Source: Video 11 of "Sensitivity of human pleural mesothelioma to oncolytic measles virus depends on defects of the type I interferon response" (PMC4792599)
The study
The authors expose human pleural mesothelioma cell lines and several types of healthy human primary cells to the attenuated Schwarz vaccine strain of measles virus, and compare infection, viral replication, cell viability, receptor expression and interferon responses.

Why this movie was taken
It is part of the time-lapse series on healthy cells. The cells are probably normal human peritoneal mesothelial cells (MES-F), cultured in a 24-well plate and exposed to measles virus encoding eGFP at a multiplicity of infection of 1. Single panel: transmitted light in grey, with any green signal reporting eGFP made from the virus in infected cells. Leica DMI6000B microscope, 10x objective. The printed clock runs from 00:00 to 003:00:00, read as days:hours:minutes (3 days); 289 frames, so about 15 min apart. No scale bar is visible.

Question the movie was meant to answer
Do these cells become infected by the virus, to what extent, and do their shape, number or survival change over time?

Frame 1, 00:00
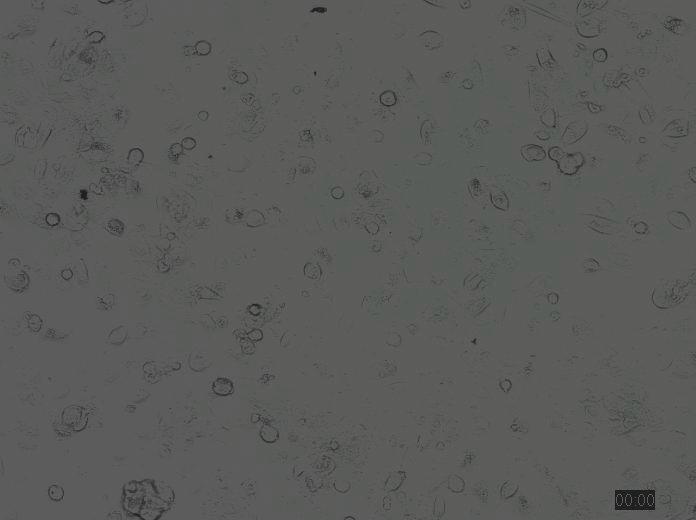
These are probably normal human peritoneal mesothelial cells, which in the body form a thin, flat sheet lining the abdominal cavity and in culture attach, spread and join into a monolayer. From other work, the vaccine strain of measles virus binds mainly CD46, a complement regulator on nearly all human nucleated cells (PMC5035964). Its H and F proteins then fuse the viral envelope with the cell membrane. The viral polymerase copies and transcribes the RNA genome in the cytoplasm, so eGFP reports viral gene expression inside a cell rather than mere binding. H and F on an infected cell's surface can also fuse it with its neighbours into a syncytium. Opposing this, a healthy cell can sense viral RNA, secrete interferon and protect itself and its neighbours. At a multiplicity of 1, about 63% of cells would receive an infectious particle if delivery were random and efficient.

At the start the density of the culture cannot be judged, because contrast is so low that little but rounded, sharply rimmed cells and a few clumps stands out. Faint oval and spindle outlines with granular centres lie between them across the whole field, so spread cells are present and more may be hidden. The round ones may be unspread, dividing or dying; one frame cannot tell. No cell shows eGFP above the uneven background, as expected before viral genes have been expressed.

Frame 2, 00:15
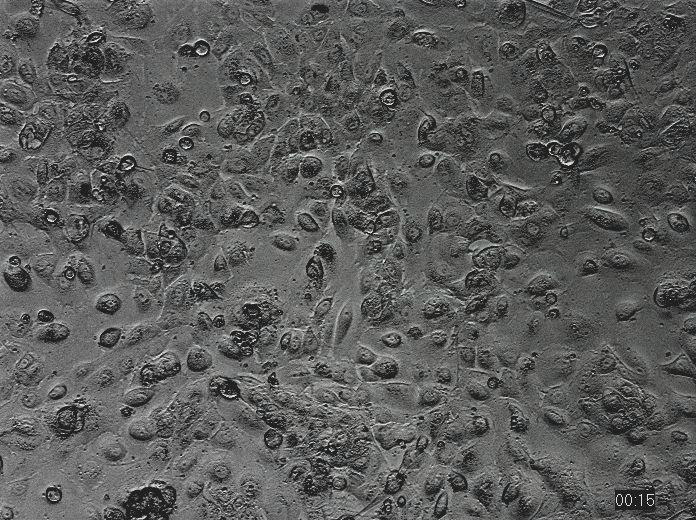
The mesothelial cells form a patchy, near-continuous layer: spread, granular cells with fine borders cover most of the surface. Cells cannot attach and spread across this area in 15 minutes, and landmarks such as the trio of rounded cells and the large clump have stayed in place, so the sudden appearance of flat cells is a change in imaging contrast, not growth.

Many cells touch their neighbours, which matters for infection because viral fusion from cell to cell needs such contact. The rounded, sharply rimmed cells now appear to lie on or among the spread ones; they are probably loosely attached or dying cells, with perhaps a few in division.

No cell shows convincing eGFP. In other cells, measles virus reporters usually take many hours to become visible, so darkness now says nothing about whether virus has entered.

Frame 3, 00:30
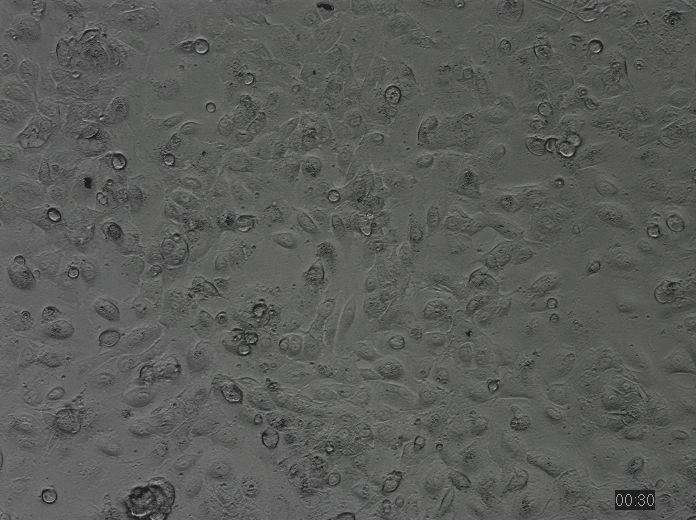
The mesothelial layer is essentially unchanged: the same spread, granular cells remain in the same contacts with their neighbours. They look fainter and flatter only because focus and contrast have shifted, so this is not evidence of spreading, thinning or cell loss. The stable arrangement suggests that most of these cells are firmly attached.

Several small rounded cells have shifted slightly, in differing directions, while nearby spread cells stay put. That fits the idea that they are loosely attached, although the focus change could account for part of it. The group I called a trio contains at least four rounded cells, better resolved now; this does not show that one divided.

No cell shows convincing eGFP. Virus may be binding or fusing with cells already, but these steps are invisible here, and viral transcription and reporter build-up probably need several more hours. Cells that were already round this early are unlikely to reflect virus-induced killing; poor attachment, prior damage or division is more plausible.

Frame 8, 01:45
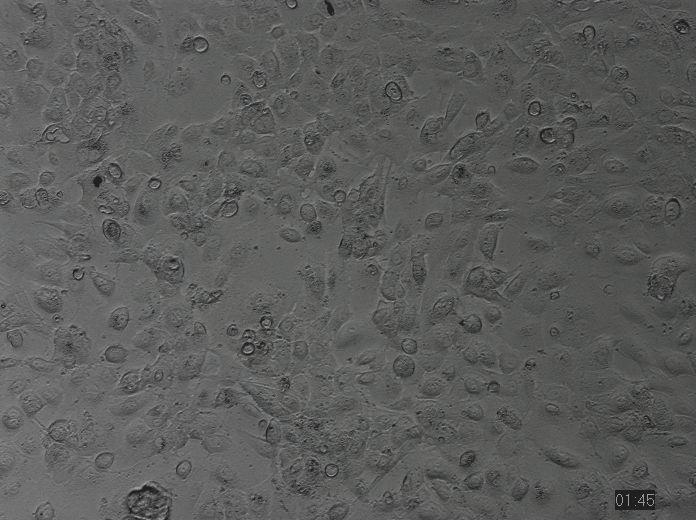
The mesothelial cells are actively crawling and changing shape: over 75 minutes many slide past one another and exchange contacts, while the large clump and several rounded cells hold their places. This is more than stage drift, because neighbours move by different amounts and directions. One spread cell near the left side, for example, elongates over about half an hour, then draws into a compact, granular oval. Actin-driven protrusion and adhesion turnover are probably responsible, as in other subconfluent cultures. My inference of a stable, firmly attached layer was too strong; these cells adhere but remain mobile.

Some sharply rimmed round cells disappear between frames, including two on the left, and the rounded group on the upper right loses its crisp outlines. Detachment, flattening or focus could explain this; no division is clearly resolved.

No cell shows convincing eGFP. The motion comes too early to attribute to viral gene expression, but it could bring future infected cells into contact with new neighbours.

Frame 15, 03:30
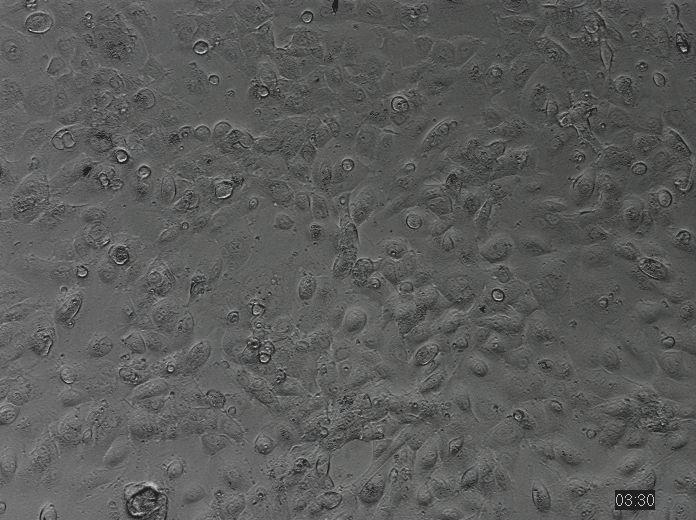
The mesothelial cells keep crawling and reshaping, and some pull in their edges and round up. On the left, an oval, granular cell drifts away from its neighbours and by 03:00 has become a compact, sharply rimmed sphere, which it still is at 03:30. Just below it, a flat granular cell contracts into a raised, lumpy body by 02:30, then becomes angular. A small round cell between them barely moves, so this is local cell behaviour rather than stage drift, though a focus change adds to the overall sharpness.

Myosin-driven contraction and loss of adhesions probably cause this. Entry into mitosis could look similar, but no clear division plate or daughter pair follows; early damage is another possibility. Elsewhere, most cells remain spread, so this is not general death.

No cell shows convincing eGFP. A virus-specific cause is unlikely this early, although without an uninfected control, effects of the inoculum or handling cannot be excluded.

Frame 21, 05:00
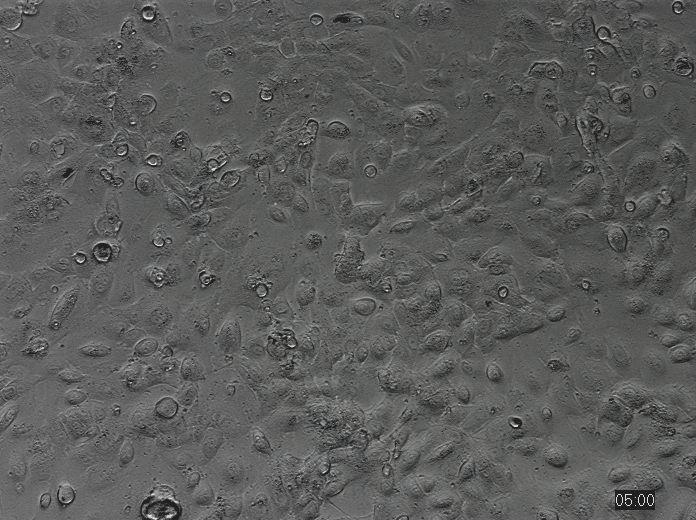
A few mesothelial cells are now letting go of the surface and probably dying, while most stay spread and mobile. Left of centre, an angular cell draws in its edges from 03:45, is a compact, sharply rimmed sphere by 04:15, and turns lobed by 05:00. A granular neighbour also condenses into a knobbly body. Actomyosin contraction followed by blebbing, as in apoptosis, would fit, but no death marker confirms it. The cell that rounded by 03:00 is still one sphere two hours later, which makes normal mitosis less likely.

Near the centre, loose round bodies pack into a mulberry-like cluster by 04:00, perhaps fragments of a dying cell or gathered rounded cells. Nearby granular cells bunch into compact masses; crawling and overlap explain this better than viral fusion, which would require newly made H and F.

No cell shows convincing eGFP: the brief signal rise at 04:30 fills the whole field and then fades, so it is background. Inoculum or handling stress remains a likelier cause of the rounding than viral replication.

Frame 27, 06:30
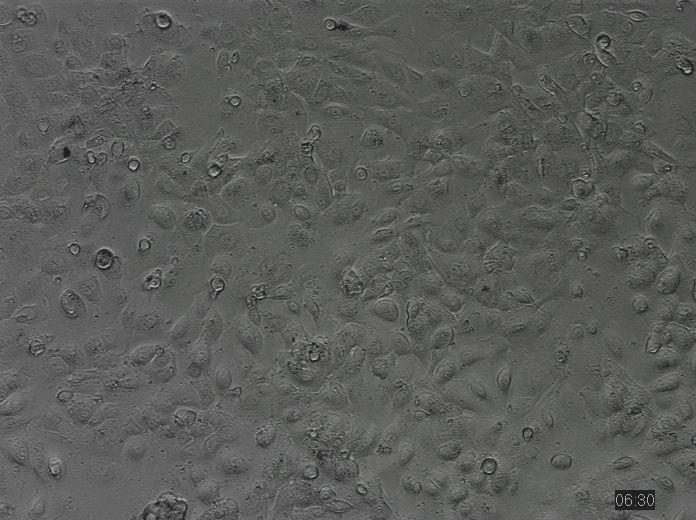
Most of the mesothelial cells remain attached and keep crawling, while individual cells contract on different schedules. Near the centre, an upright, granular mass shortens from about 05:30 and is a compact, knobbly body by 06:00, which it remains. Contraction with loss of adhesion, perhaps early death, would fit; its outlines do not show whether it is one cell or several. In the lower part of the culture, an oval granular cell becomes a sharply rimmed sphere by about 06:15. This could be mitotic rounding, and daughters or persistence as one sphere should help decide. The cell that rounded by 03:00 is still undivided, further weakening mitosis there.

The mulberry-like cluster loosens and now sits over a broad granular area. It may be dead-cell fragments carried by, or being taken up by, living neighbours, but overlap alone cannot show phagocytosis.

No cell shows convincing eGFP, so viral gene expression is still undetected, though infection is not excluded. Softer focus flattens many outlines, so fainter cells do not imply loss.

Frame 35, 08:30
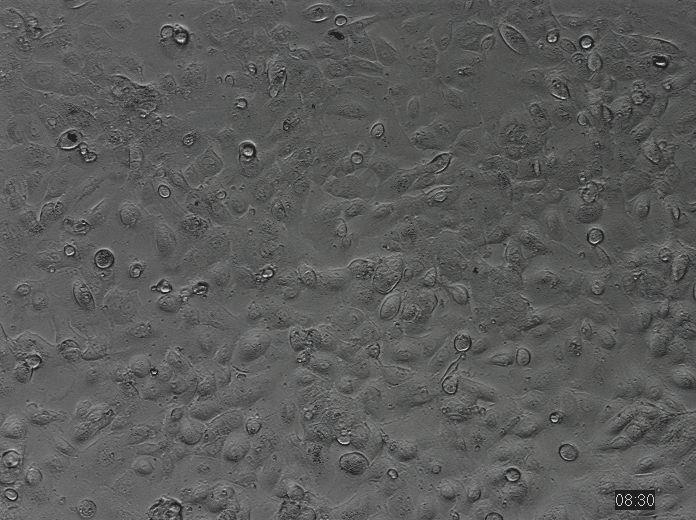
More mesothelial cells are rounding up, each at its own time, while most stay spread and keep crawling. In the lower-right part of the culture, an oval cell is a sharply rimmed sphere by 07:15 and stays one until 08:30. Two larger granular cells nearby become spheres by 08:15. One trails a thin tail and the other stays joined by fine strands to a contracting neighbour. These are probably retraction fibres, membrane still tethered where adhesions have not let go. The second pair was already two bodies at 07:45, so the strands are not evidence of cytokinesis.

Near the upper left, a spread cell narrows from about 07:15 and is a compact, bright body by 08:30, probably through actomyosin contraction. Mitosis could explain some fresh spheres, but the cell round since 03:00 is still undivided, and the one that rounded near 06:15 shows no clear daughters.

No cell shows convincing eGFP, so a viral cause for the rounding remains unsupported.

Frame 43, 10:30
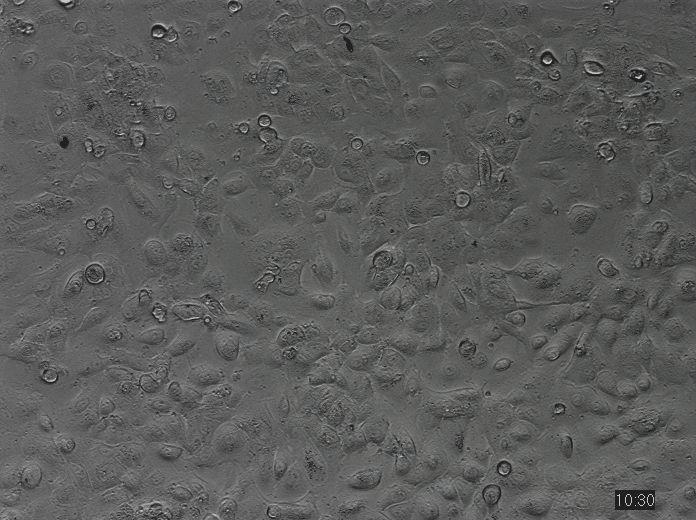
The rounding proves partly reversible: some compacted mesothelial cells change shape again while others stay as spheres, and most of the culture remains attached and mobile. In the lower right, the cell that was a sphere from 07:15 narrows to an oval by 09:15 and shows no daughter pair, so it was probably not a completed division. Of the strand-linked pair, the upper cell stays round while its partner flattens, and the link is gone by 10:15, which fits tethers releasing. The cell that trailed a thin tail loses it and becomes oval.

Near the upper left, the compact, bright cell does not respread but throws out large, smooth lobes: a chain of them by 09:15, then a bright ball capping a swollen, clear one by 10:15. Such swelling and blebbing would fit a dying cell whose cortex is failing, though no death marker confirms it.

To the right of centre, spread cells draw out long, thin extensions with inward-curving edges by 10:30, probably shaped by actomyosin tension between the remaining adhesions. The cell round since 03:00 remains undivided after more than seven hours, arguing strongly against normal mitosis.

No cell shows convincing eGFP: the faint haze at 09:15 spans many cells and is gone by 09:30, so it is background. Viral gene expression remains undetected, not excluded.

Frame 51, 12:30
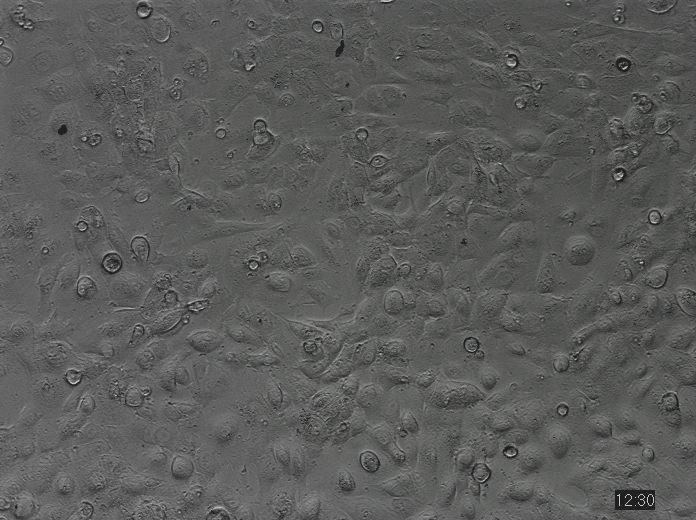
The mesothelial cells keep switching between compact and spread shapes, usually within an hour or two, so rounding alone is a poor sign of death here. Right of centre, a granular cell tightens into a sharply outlined lens around 11:15, then opens into a broad, low disc by 12:15. Just below it, a smaller cell becomes bright and compact by 11:15, turns angular by 11:45 and has merged into the flat layer by 12:15. Both fit actomyosin contraction followed by renewed adhesion and spreading, and neither leaves a clear daughter pair.

The long extensions drawn out by 10:30 are gone by 11:15, probably because their adhesions released and the cells pulled them in. Meanwhile a flat oval cell in the lower part becomes a sharply rimmed sphere by about 12:15; this could be mitotic rounding or another contraction.

The cell round since 03:00 remains undivided and unspread after more than nine hours. That is too long for a normal mitosis; injury or an unusually long contraction could explain it, and its shape alone does not say which.

No cell shows convincing eGFP, so viral gene expression remains undetected at twelve and a half hours.

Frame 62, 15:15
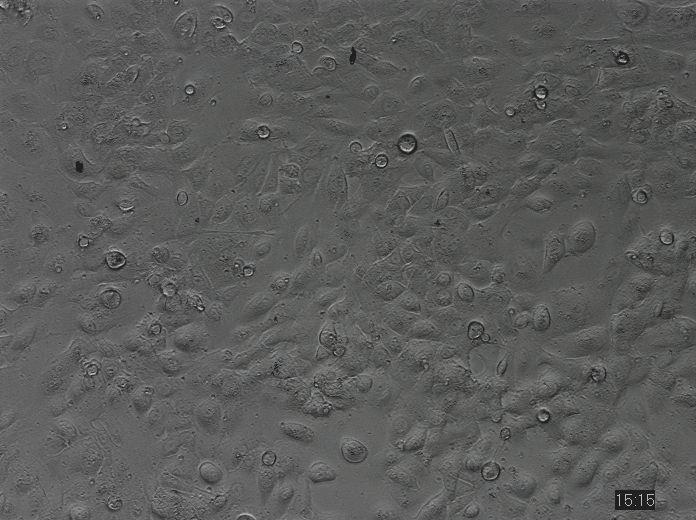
Some mesothelial cells are now contracting without recovering, while most stay attached and mobile. In the lower-right part of the culture, an elongated granular body condenses into a lumpy mass by 14:00 and a smaller, rough-surfaced ball by 15:15. Lower down, a sharply rimmed round cell turns irregular by 13:30 and remains small and granular. Early death with shrinkage and fragmentation would fit both, but neither has a death marker, and the first could still respread.

Near the upper centre, a new sphere appears by 13:30 and is still single at 15:15. Mitotic rounding remains possible, since a slow division could take this long. The lower cell that rounded near 12:15 appears to persist as a flatter oval without a clear daughter pair, so contraction fits better there. The cell round since 03:00 remains single after twelve hours.

No cell shows convincing eGFP, and granular cells crowded below the centre retain visible boundaries in places. Neither viral expression nor syncytium formation is therefore evident, and these scattered losses cannot yet be tied to virus.

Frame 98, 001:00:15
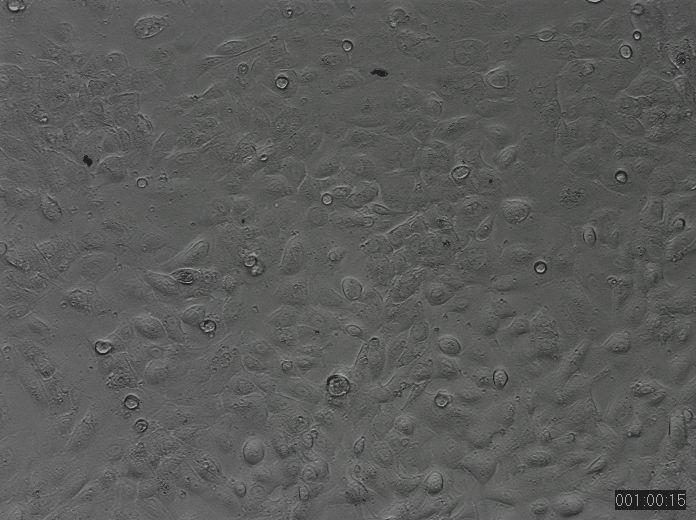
The mesothelial layer passes the one-day mark largely attached and still rearranging, and its longest-rounded cell is probably spreading again. The left-hand cell round since 03:00 lies against a spread neighbour from about 16:15, is oval by 18:15, and by 00:15 on day 1 is a darkly granular body tapering within a flat spindle. Renewed adhesion fits best; engulfment by the neighbour is harder to exclude. Fifteen hours as a sphere was therefore not proof of death.

The upper-centre sphere stays round through 18:45, narrows to an oval by 19:15 and then flattens without daughters. To its right, another cell rounds up by 18:45, is two-lobed from 19:15 to 20:00, is a single sphere at 20:15 and has flattened by 20:45. A failed cytokinesis or one large bleb could explain this. Below the centre, a lumpy granular body draws itself into a sharply rimmed sphere by 00:15.

No cell shows convincing eGFP: the haze at 21:15 spans many cells and is gone by 22:45. In permissive cells reporter is often visible by a day, so darkness now hints at slow, weak or blocked infection. It cannot separate poor entry from interferon restraint or low detection sensitivity.

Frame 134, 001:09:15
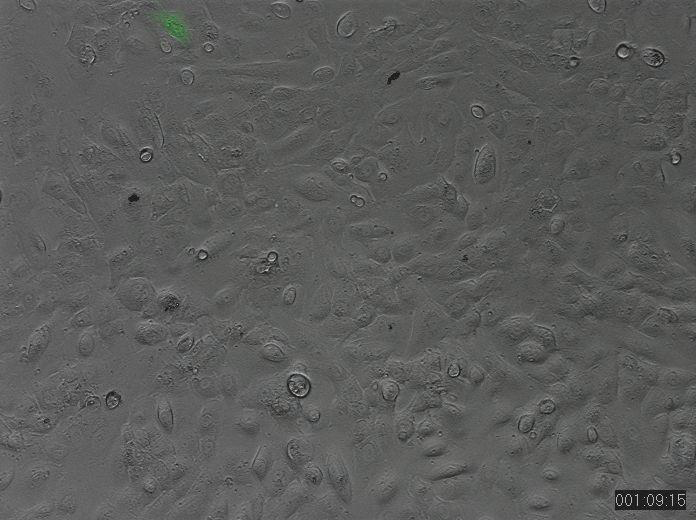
One mesothelial cell near the upper left is now making viral protein products, the first convincing eGFP in this culture. Its signal is barely detectable by about 04:15 to 04:45 on day 1, some 28 hours in, and the cell's total signal rises roughly fivefold between 05:45 and 09:15. Unlike the earlier hazes, it persists, brightens and stays confined to one cell-sized patch. The viral polymerase is probably transcribing and copying the genome there, so reporter accumulates faster than it is lost. The cell appears spread and elongated, and it shifts away from nearby landmarks as it brightens, so it is probably still crawling.

Its neighbours remain dark, and no enlarged fused cell surrounds it. One positive cell among hundreds is far below the 63% ideal, consistent with inefficient entry or restrained replication; interferon is one possibility.

Elsewhere, cells keep contracting and respreading. The sphere below the centre loosens by 01:45, lies as a granular, spread cell through about 07:15, and is round again by 07:45. It stays dark, so this reversal does not implicate the virus.

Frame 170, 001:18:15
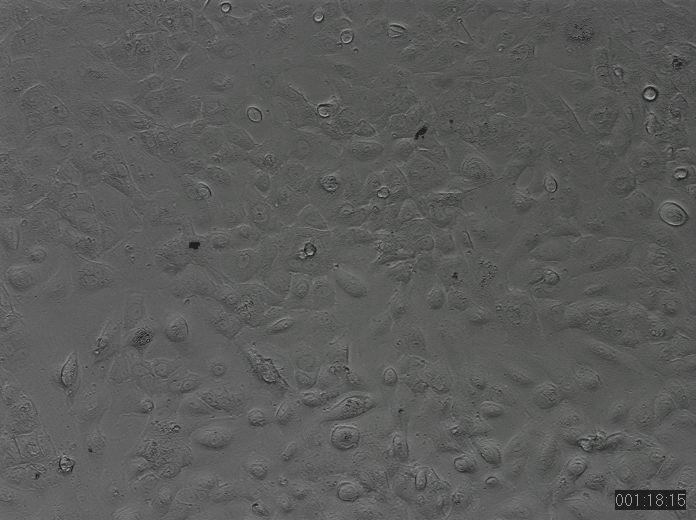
The only infected cell seen so far rounds up and then probably ruptures. By 10:45 its elongated, spread body has become a compact sphere at the upper edge of the field. The peak brightness climbs steeply, but the cell's total eGFP stays nearly level from 09:45, so contraction has packed the reporter into a smaller, thicker body rather than speeding its synthesis. The sphere is still bright at 14:00. At 14:15 its eGFP has vanished, yet a dark, raised body remains at the same place and lingers there afterwards. Detachment or crawling away cannot explain that; sudden leakage of soluble eGFP through a broken membrane can. Virus-induced death is the likely cause, without a death marker to confirm it. No syncytium or new eGFP appears; the haze at 16:45 fills the whole field and fades.

Dark cells also keep remodelling. Near the centre, a smooth, clear sphere balloons from a flat cell at 10:00 and collapses by 11:15, perhaps a giant bleb or vacuole. The sphere below the centre is still round at 13:15 and is a flat, granular cell by 15:00, its second respreading, so it is not clearly injured. Most cells remain attached, and infection is not visibly spreading through this culture.

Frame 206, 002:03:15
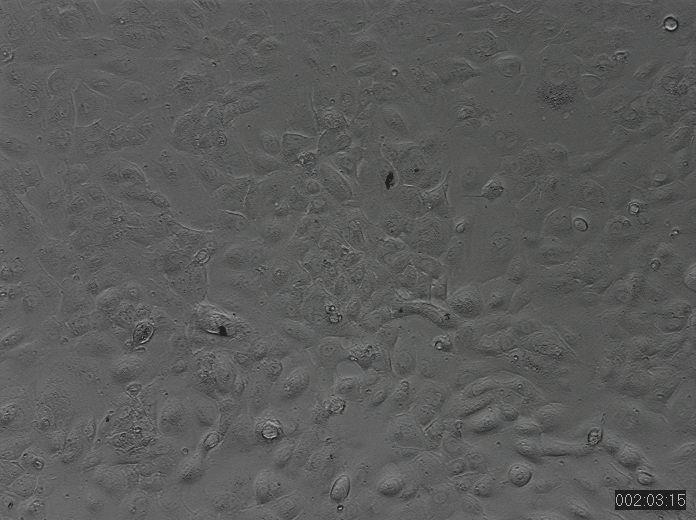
The mesothelial layer keeps moving and rearranging cell by cell, still with no sign that the virus has spread. Left of the lower centre, an elongated granular cell pulls in by 19:45, becomes a knobbly, sharply rimmed body by 21:15 and probably stays compact through 03:15. Six hours without respreading or clear daughters could mean injury or a long contraction, without visible viral expression. A nearby sphere behaves differently: round at 22:45, it probably becomes a spindle by 00:15, consistent with renewed adhesion.

Adherent cells are probably carrying debris as they crawl. Two dark fragments and a granular clump on the upper right shift the same general way by unequal amounts, while a darkly granular cell on the left barely moves and a loose sphere goes the opposite way, so stage drift alone cannot explain it.

No cell shows convincing eGFP thirteen hours after the sole positive cell lost its signal. Crowded and arching cells keep visible boundaries in places, so a syncytium is not evident. Local spread seems inefficient; interferon restraint or too little released virus are possible reasons.

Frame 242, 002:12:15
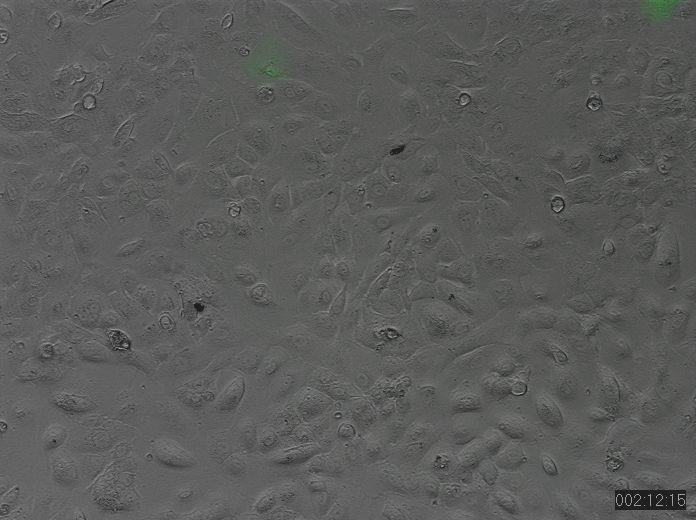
Viral gene expression has returned in a few mesothelial cells, so my view that infection was not visibly spreading was premature. Near the upper left, eGFP is faintly detectable by about 06:00, 54 hours in, and strengthens by 12:15 in a diffuse, roughly cell-sized patch. A second, brighter cell comes in across the upper-right edge from 08:30, already positive. A third, faint one persists along the upper edge from about 07:15 until it slips out of view by 11:30. The first signal comes about 16 hours after the earlier positive cell lost its eGFP, and two of the three lie near the place where that happened. A second round seeded by locally released virus would fit, but cells have moved meanwhile and slow expression from the original inoculum is equally possible. Nearby cells remain dark and no enlarged fused cell is evident, so infection is still rare and local fusion inefficient.

On the left, the darkly granular cell that was round for much of the first day contracts again: a sphere at 06:15, a spindle by 09:15, round at 10:45 and lumpy at 12:15. Repeated reversals point to a living, contractile cell rather than settled death. Most cells stay attached.

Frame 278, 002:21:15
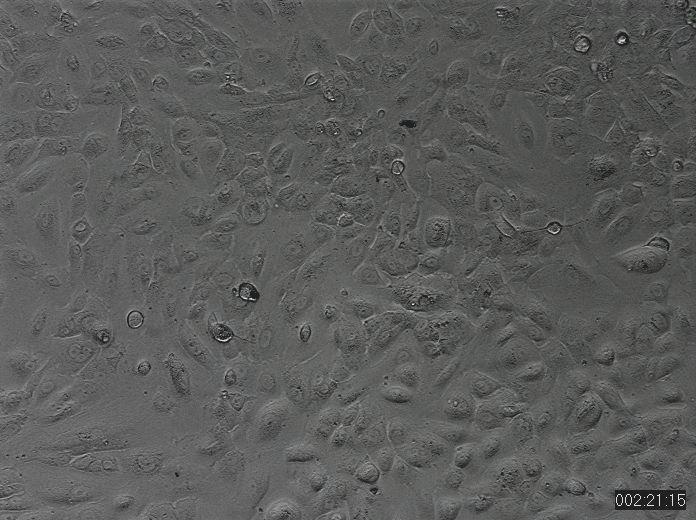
Viral gene expression ends in rounding again, and two of the three infected mesothelial cells then probably rupture in view. The cell at the upper-right edge condenses by 13:45, is last seen bright and cut off by the edge at 14:30, and leaves a small eGFP-bearing fragment behind; its fate lies outside the field. Another comes in from the upper edge from 14:45, probably the faint third cell, is compact by 16:45 and a small sphere by 18:15. Its eGFP fades to a blur at 18:45 and is gone by 19:00, leaving a lumpy dark remnant.

The diffuse cell beside it stays spread to 18:15, pulls into a brilliant sphere by 18:45 and sheds small eGFP-filled fragments joined by strands, probably retraction remnants or blebs. It is still bright at 20:00; at 20:15 only a trace remains over a lumpy body in the same place, and none by 20:30. Loss within one frame from a body that stays put fits membrane rupture and leakage of soluble eGFP, the end the first infected cell met.

Dark cells round up too: one below the centre-left draws into a sphere with dark debris stuck to it, so cells do carry debris. Most cells stay attached, with no visible syncytium, so infection remains rare.

